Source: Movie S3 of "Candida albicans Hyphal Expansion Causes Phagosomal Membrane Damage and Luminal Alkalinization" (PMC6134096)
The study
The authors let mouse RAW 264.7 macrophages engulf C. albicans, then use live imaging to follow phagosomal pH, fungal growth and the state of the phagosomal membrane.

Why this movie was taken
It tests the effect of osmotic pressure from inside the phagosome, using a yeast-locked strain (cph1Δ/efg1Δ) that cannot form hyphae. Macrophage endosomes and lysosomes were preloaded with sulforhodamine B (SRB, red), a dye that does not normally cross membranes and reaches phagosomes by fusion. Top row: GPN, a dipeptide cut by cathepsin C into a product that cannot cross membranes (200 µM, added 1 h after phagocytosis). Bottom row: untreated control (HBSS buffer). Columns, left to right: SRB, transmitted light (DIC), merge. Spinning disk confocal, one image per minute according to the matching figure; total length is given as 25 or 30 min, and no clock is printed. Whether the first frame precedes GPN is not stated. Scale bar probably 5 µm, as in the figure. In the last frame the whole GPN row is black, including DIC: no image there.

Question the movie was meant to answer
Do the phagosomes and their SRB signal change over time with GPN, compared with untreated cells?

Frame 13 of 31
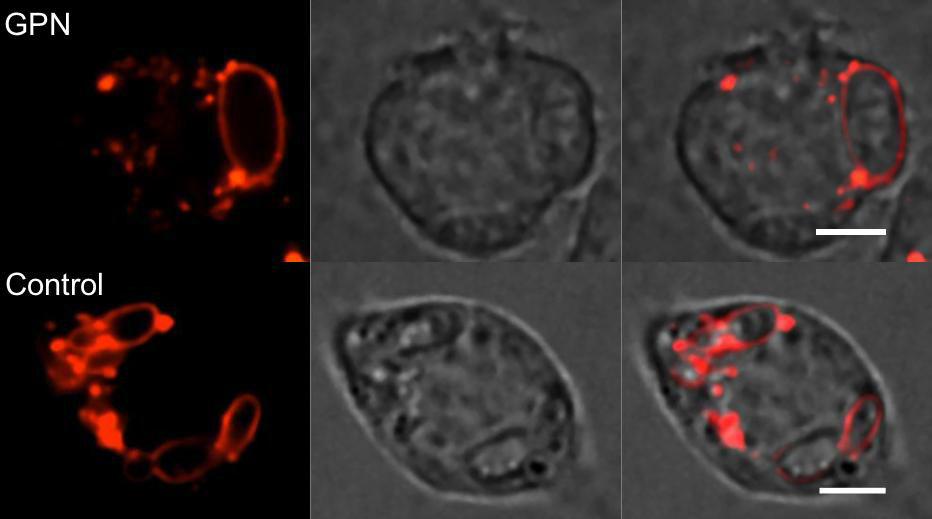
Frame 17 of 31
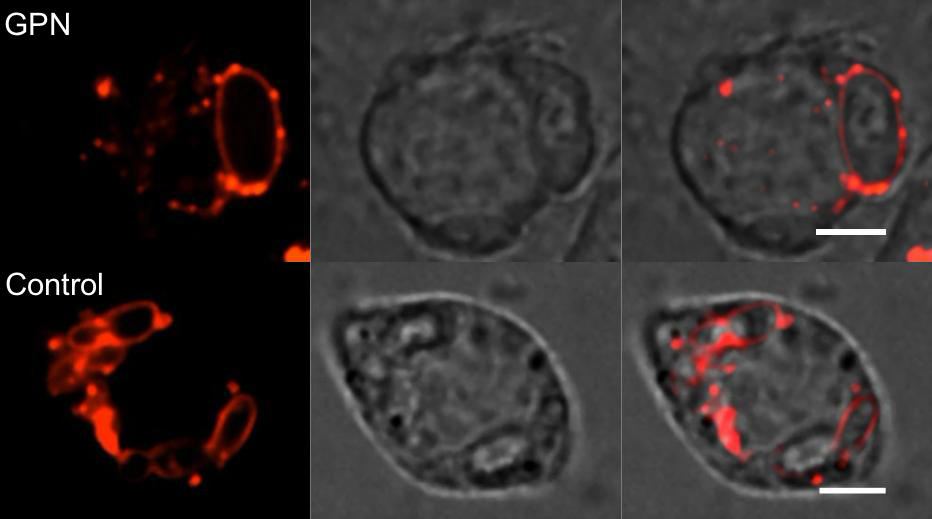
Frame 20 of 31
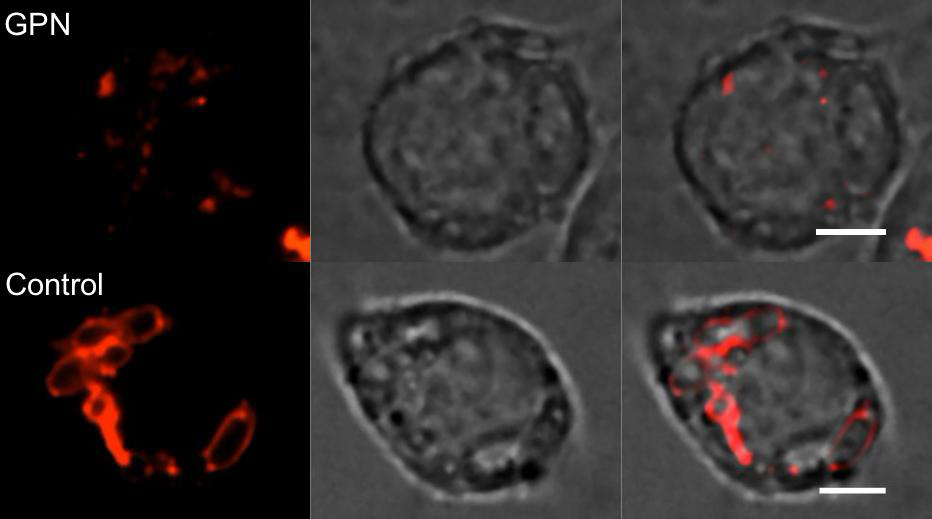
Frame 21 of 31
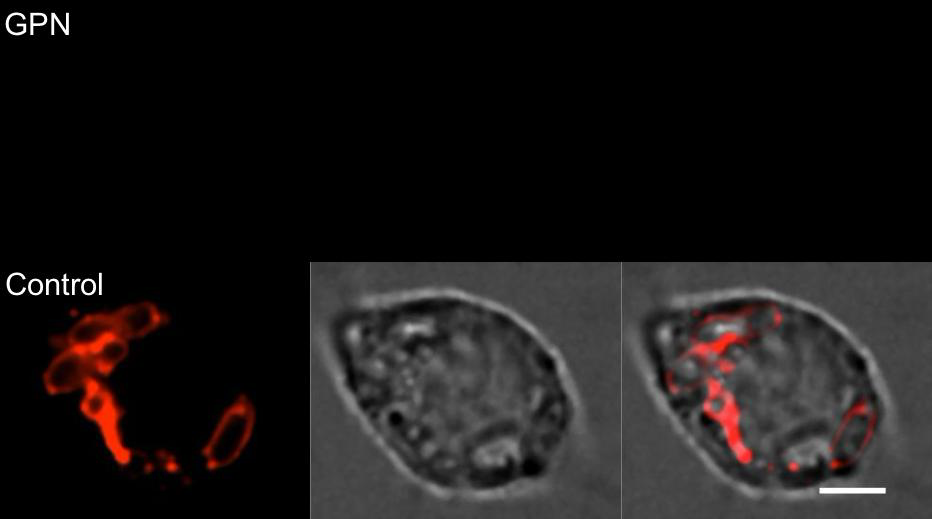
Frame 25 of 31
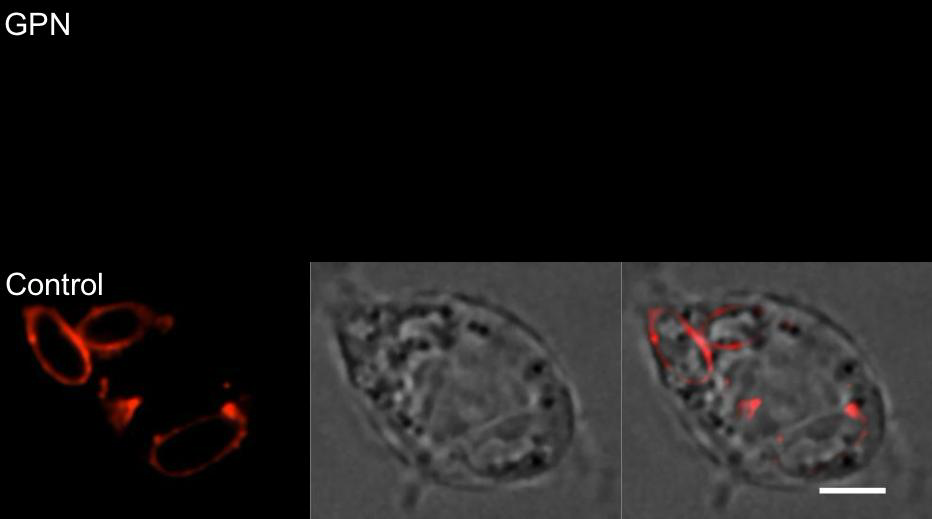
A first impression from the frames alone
The phagosome loses its whole SRB rim within one frame after almost no swelling. Frames show a closed, bright rim at 19. At 20 it is gone except for remnants near the base, while the yeast outline stays. The phagosome had lengthened only slightly and no wide dye-filled lumen opened around the yeast. Established: water entry should first round up a slack compartment, and a lipid bilayer tolerates only a few percent of area stretch. Inference: a membrane tightly fitted to a yeast has little slack, so it could fail with almost no visible swelling. The focus also shifts at this frame, and the control's lone yeast lost and regained its rim through focus alone, so rupture is plausible but not shown.

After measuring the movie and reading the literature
Yeast-filled phagosome loses its dye in one frame
In one macrophage treated with GPN, the compartment around one swallowed yeast kept a closed ring of trapped dye for 19 frames, lengthened by about 8%, and had lost almost all the dye by the next frame, most likely because its membrane broke.

What is missing comes first: there is no second optical plane, membrane marker, galectin-3 or cathepsin C inhibitor, and only one GPN cell. The clear event is 1 of 2 phagosomes in that cell.

A yeast engulfed by a macrophage sits in a membrane compartment, here filled with a trapped red dye that forms a ring around it. GPN is meant to draw water in. The first reader saw the larger ring vanish between frames 19 and 20 after almost no swelling, and asked whether a tight membrane could burst without visibly inflating.

The loss is real. The ring is closed at all angles through frame 19 and gone at 20; 94% of the red signal in and around it disappears, 99% if the basal blob is left out. The image plane did change somewhat: DIC and vesicle correlations fall below those of the preceding steps, and 9 of 17 vesicle peaks are not found again. Still, earlier changes as large left the ring intact, and the control's real refocus is far larger. A control phagosome drifting out of focus shrinks, fills in and fades over many frames before returning; that does not happen here. Fig. 5 shows this cell at 24 min in an image that by eye is not movie frame 20, and the ring is still absent. In Movie S1, 1 of 2 phagosomes loses its dye in a single frame while the stained wall of its fungus stays visible, though the plane changes there too; the other fades slowly over about twenty frames. So both abrupt and slow loss occur. I put membrane rupture at about 80%.

'Almost no swelling' needs correcting. The ring lengthened from 8.1 to 8.8 µm at constant width, about 8% in modelled surface, and no fluid-filled space opens, whereas the GPN cell of Movie S2 grows an obvious vacuole. Focus contributes to the number, and 8% already exceeds what a bare bilayer is thought to bear. The tight-fit idea is allowed, not shown. The smaller phagosome's loss at frames 5-6 coincides with a larger focus change and is not counted.

The paper already reports this dye loss in this cell and calls it rupture. Left as new are only the suddenness and the small size change of one phagosome. Abrupt breakage is known for bacterial vacuoles, and limited stretch of Candida phagosomes is discussed by the same group. Whether GPN acts osmotically is disputed: it did not acutely burst lysosomes in another cell type.

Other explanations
1. Focus shift hides an intact rim: about 0.12. For: lower DIC and vesicle correlation at 19-20; control rims do vanish and return. Against: some vesicles stay, equal earlier steps kept the rim, no cap, still absent in the separate 24-min figure image.
2. Missing frames, so 'one frame' is longer than 1 min: can coexist with rupture, about 0.2. The DIC change equals a 3-frame lag; no clock.
3. Bleaching or gradual leak: explains the slow dimming, not a 94% one-step loss; under 0.02.
4. Dye removed by vesicle or tubule retrieval, or by exocytosis: about 0.05. No new bright vesicles at frame 20; the yeast is still in the cell in DIC.
5. Rupture or leak not caused by osmotic load (GPN as weak base): not excluded; no cathepsin C control. HEK lysosomes kept small dyes under 200 µM GPN (PMC6382017).

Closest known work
Nearest: PMC6134096, the source (opened, passages): same cell, same loss, same conclusion. Left as new: only that this one loss takes one frame and follows about 8% lengthening.
PMC7713255 (opened): same group; limited stretch of phagosomes, lysosome insertion supplies area, blocking it gives early rupture seen as SRB leakage. Hyphal growth, not GPN.
PMC7416114 (opened, passages): bacterial vacuoles break abruptly after slow sphingomyelin exposure; GPN gives galectin-8-positive damage. Different cargo and reporter.
PMC6382017 (opened, passages): GPN did not acutely rupture HEK lysosomes and acts without cathepsin C; conflicts with the osmotic reading.
PMC6199499 and PMC10581180 (opened, passages): hyphal rupture commentary; ESCRT and Cx43 at Candida phagosomes. No match on timing or GPN.

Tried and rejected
Focus shift as the whole cause: tested with registered DIC correlation against the control's refocus (0.38 there, 0.74 here); made unlikely, not excluded. Vesicle matching: includes 5 label peaks and fails for 9 of the other 17, so weak support only. First size measure (thresholded hole) suggested about +29%, inflated as the rim dims and thins; replaced by ridge fit, +10%. Bleaching rejected for the step, accepted for the slow dimming. That the 24-min figure panel is movie frame 20: rejected by eye; no pixel comparison possible. Smaller phagosome as a second case: not counted, focus change too large. Dye in the cytosol: not testable, display clipped.

